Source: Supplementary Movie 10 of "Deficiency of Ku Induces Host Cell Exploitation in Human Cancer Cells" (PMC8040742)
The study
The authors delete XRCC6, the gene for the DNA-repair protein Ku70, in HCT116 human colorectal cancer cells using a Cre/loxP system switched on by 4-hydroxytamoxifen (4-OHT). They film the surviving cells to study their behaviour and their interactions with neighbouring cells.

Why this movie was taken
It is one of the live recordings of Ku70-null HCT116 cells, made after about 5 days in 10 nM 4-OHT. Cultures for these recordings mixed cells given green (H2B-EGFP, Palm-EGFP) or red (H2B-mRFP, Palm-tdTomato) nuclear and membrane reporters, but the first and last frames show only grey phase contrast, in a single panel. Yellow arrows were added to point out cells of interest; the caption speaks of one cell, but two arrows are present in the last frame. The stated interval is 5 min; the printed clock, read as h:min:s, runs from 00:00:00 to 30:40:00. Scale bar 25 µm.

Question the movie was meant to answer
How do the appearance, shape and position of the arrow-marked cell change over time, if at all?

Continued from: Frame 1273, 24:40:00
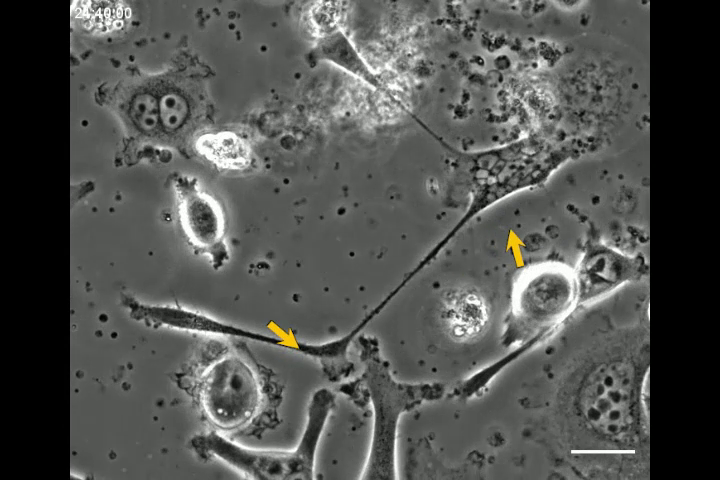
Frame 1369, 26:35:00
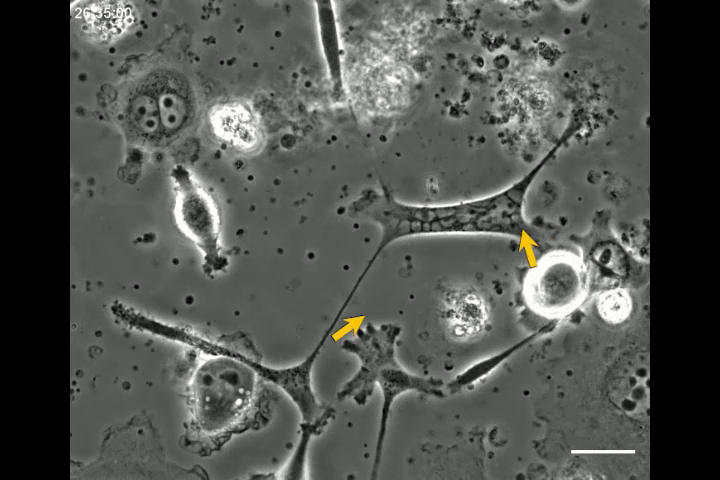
The arrow-marked cell reverses direction without breaking. The front body puts out ruffled lobes on both sides of the bridge by 25:20, and its compartments shift roughly 25–30 µm back toward the rear while its broad sheet among the remains collapses into a narrow trailing arm. The bridge shortens from about 70 to 55 µm, yet thins again, so the earlier thickening was brief and cytofission remains possible but unrealized.

By 26:35 the front body is a taut, concave-sided band, its compartments squeezed into a few rows between several anchored corners. This probably reflects contraction against persistent adhesions. The second tether fades to a barely visible strand as its dark foot becomes part of a spindle leaving the field, which favours a neighbour's process.

The rear grows an arm that meets the lower neighbour by 25:20, making a three-way junction that shifts away from the front. Contact is clear, but fusion cannot be judged.

Nearby, the cell with two polar tufts stretches between them, probably pulling on both footholds.

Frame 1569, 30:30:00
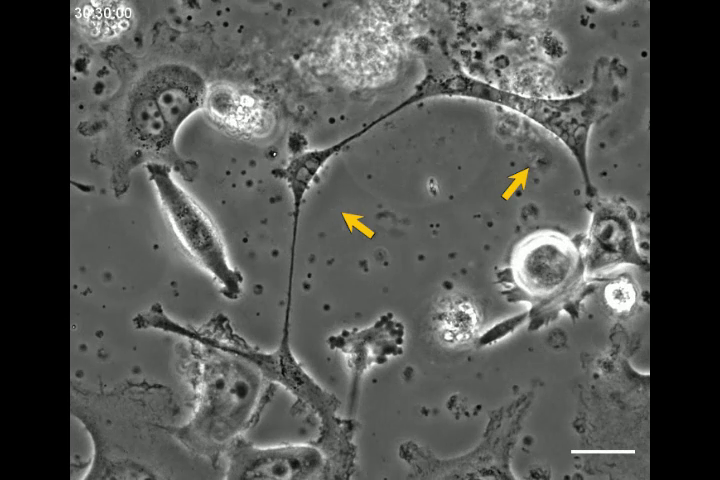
The arrow-marked cell divides its front body's contents between two smaller territories, still without breaking apart. From 26:35 the band stretches between a foot growing toward the bipolar spindle cell and a far end that absorbs its trailing arm by 27:50. Most compartments gather at that far end, and the emptied middle narrows into a new neck by 29:10, about 40 µm long at 30:30. By then a small node keeps only a few compartments while the main body arches away among the remains, gripping at several points. Traction from opposing feet, with cortical tension squeezing cytoplasm, probably drives this. If the compartments are micronuclei, DNA is being shared unequally; vacuoles would carry no such consequence.

The old bridge thickens around 27:50, then thins again at about 55 µm, so cytofission remains incomplete. The rear separates from the lower neighbour by 27:50, favouring transient contact over fusion. It spreads a broad foot with no visible nucleus, and by about 30:25 this foot meets the ruffled lamella of another cell advancing from below.

Nearby, the spindle cell lengthens, the neighbour under the rear flattens as its halo fades, and the many-footed cell from the field's edge draws its arms into a compact head of dark, beaded tufts by about 28:00.

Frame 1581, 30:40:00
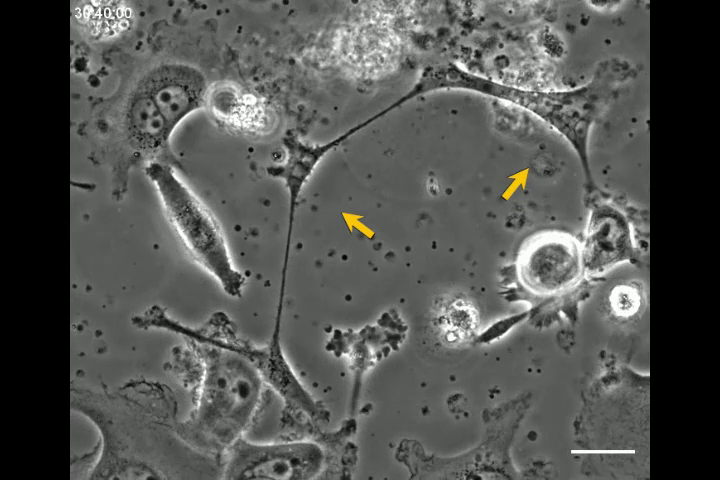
The arrow-marked cell ends the recording still in one piece: its small node, main body and rear remain joined by two thin bridges. The neck to the main body and the old bridge, still about 55 µm long, neither snap nor shorten, so cytofission is not completed here. The two arrows now point toward the node and main body, both parts of this connected cell.

The rear changes most, with its broad foot narrowing by 30:35 and drawn into a tapered end by 30:40. It pulls back from the ruffled lamella of the neighbour it had just met, whose edge stays behind. Adhesions there probably released under contraction, so this contact too was brief. The node ruffles while keeping its few compartments, and the main body keeps its arched edge and its arm touching the neighbour beside the large sphere.

Over the movie, a sphere has survived blebbing, spread, and stretched into a motile, branched network. Actomyosin and adhesion clearly outlast Ku70 deletion. Fragmented nuclei are the likelier identity for many compartments, since several hold nucleolus-like spots and they appear after a division-like event, but phase contrast alone cannot exclude vacuoles, and the cell's long-term fate stays unresolved.

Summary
Ku70-deleted HCT116 cells in this culture keep a working cortex and adhesion machinery amid many remains. From other work, Ku loss kills human cells, though whether telomere loss is the cause is disputed [PMC10374653]; this phase-contrast movie shows only the cell behaviour. The marked cell is a smooth, weakly attached sphere until about 00:50. By 01:05 it elongates, blebs and forms two lobes, which look like one body by 02:00. This was probably a division whose furrow regressed, though one body covering the other is not excluded. From 02:25 it grips and spreads. By 10:55 it is flat and polarized, with many rounded compartments and a taut concave edge opposite a lamella. That edge fills in by 12:05. Adhesion, protrusion and actomyosin tension probably drive its migration from 13:45. By 18:50 opposed traction has drawn it into two territories joined by a strand, which lengthens to about 70 µm by 24:40 and then shortens. A second neck forms by 29:10, and the cell remains connected at 30:40. Neighbours repeatedly round, respread and bleb, and one splits in two at 12:15, rejoins by 13:15 and has two nuclei by 18:50.

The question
The marked cell changes greatly in appearance, shape and position. It goes from an isolated sphere (00:00:00) to a ruffled, attached cell (03:15), then to a flat, polarized cell full of compartments (10:55). Later it is two territories joined by a thin bridge (22:10), and finally three, joined by two bridges (30:40). Its compartment-bearing body travels well over 100 µm, moving back toward the rear between 24:40 and 26:35, while the rear moves less. The movie answers the descriptive question clearly. It answers the cause only partly. The authors' caption calls the compartments multiple fragmented nuclei, but without visible chromatin or an undeleted control this movie cannot by itself prove that, or that Ku70 loss produced this behaviour. No complete break is seen.

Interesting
1. The many unequal compartments move separately and squeeze through necks (15:00–17:50), and are finally shared unequally between node and main body (27:50–30:30). They are probably nuclear fragments from failed mitosis, possibly with vacuoles among them: several hold nucleolus-like spots, and in another recording of this study a Ku70-null cell with a similar foam of compartments appears to carry H2B signal in them. I am fairly confident that they are separate bodies, moderately that most contain DNA. H2B imaging of this cell type with lamin B1 and lysosomal or macropinocytic markers would test this.

2. The rear territory shows no visible nucleus, yet ruffles, spreads and retracts from about 18:50 to 30:40. Cytoplasm fed through the bridge, or existing machinery alone, could sustain it; in other cells, two-dimensional migration does not need a nucleus [PMC7500557]. I am confident of the activity, but less so that it lacks a nucleus. Chromatin imaging, photobleaching across the bridge and laser-cutting it would test this.

3. A neighbour is followed from apparent division (12:05–12:15) through rejoining (13:00–13:15) to a flat cell with two nuclei (18:50), repeating the marked cell's early sequence. This makes failed cytokinesis the likelier reading for both, and another neighbour is also binucleate. Blebbing is often reversible too: the marked cell recovers and spreads, and other blebbed cells smooth again, some only temporarily. I am fairly sure of these events, but unsure of a link to Ku70. Chromatin and membrane reporters, caspase and membrane-integrity reporters, undeleted controls and Ku70 re-expression would test it.

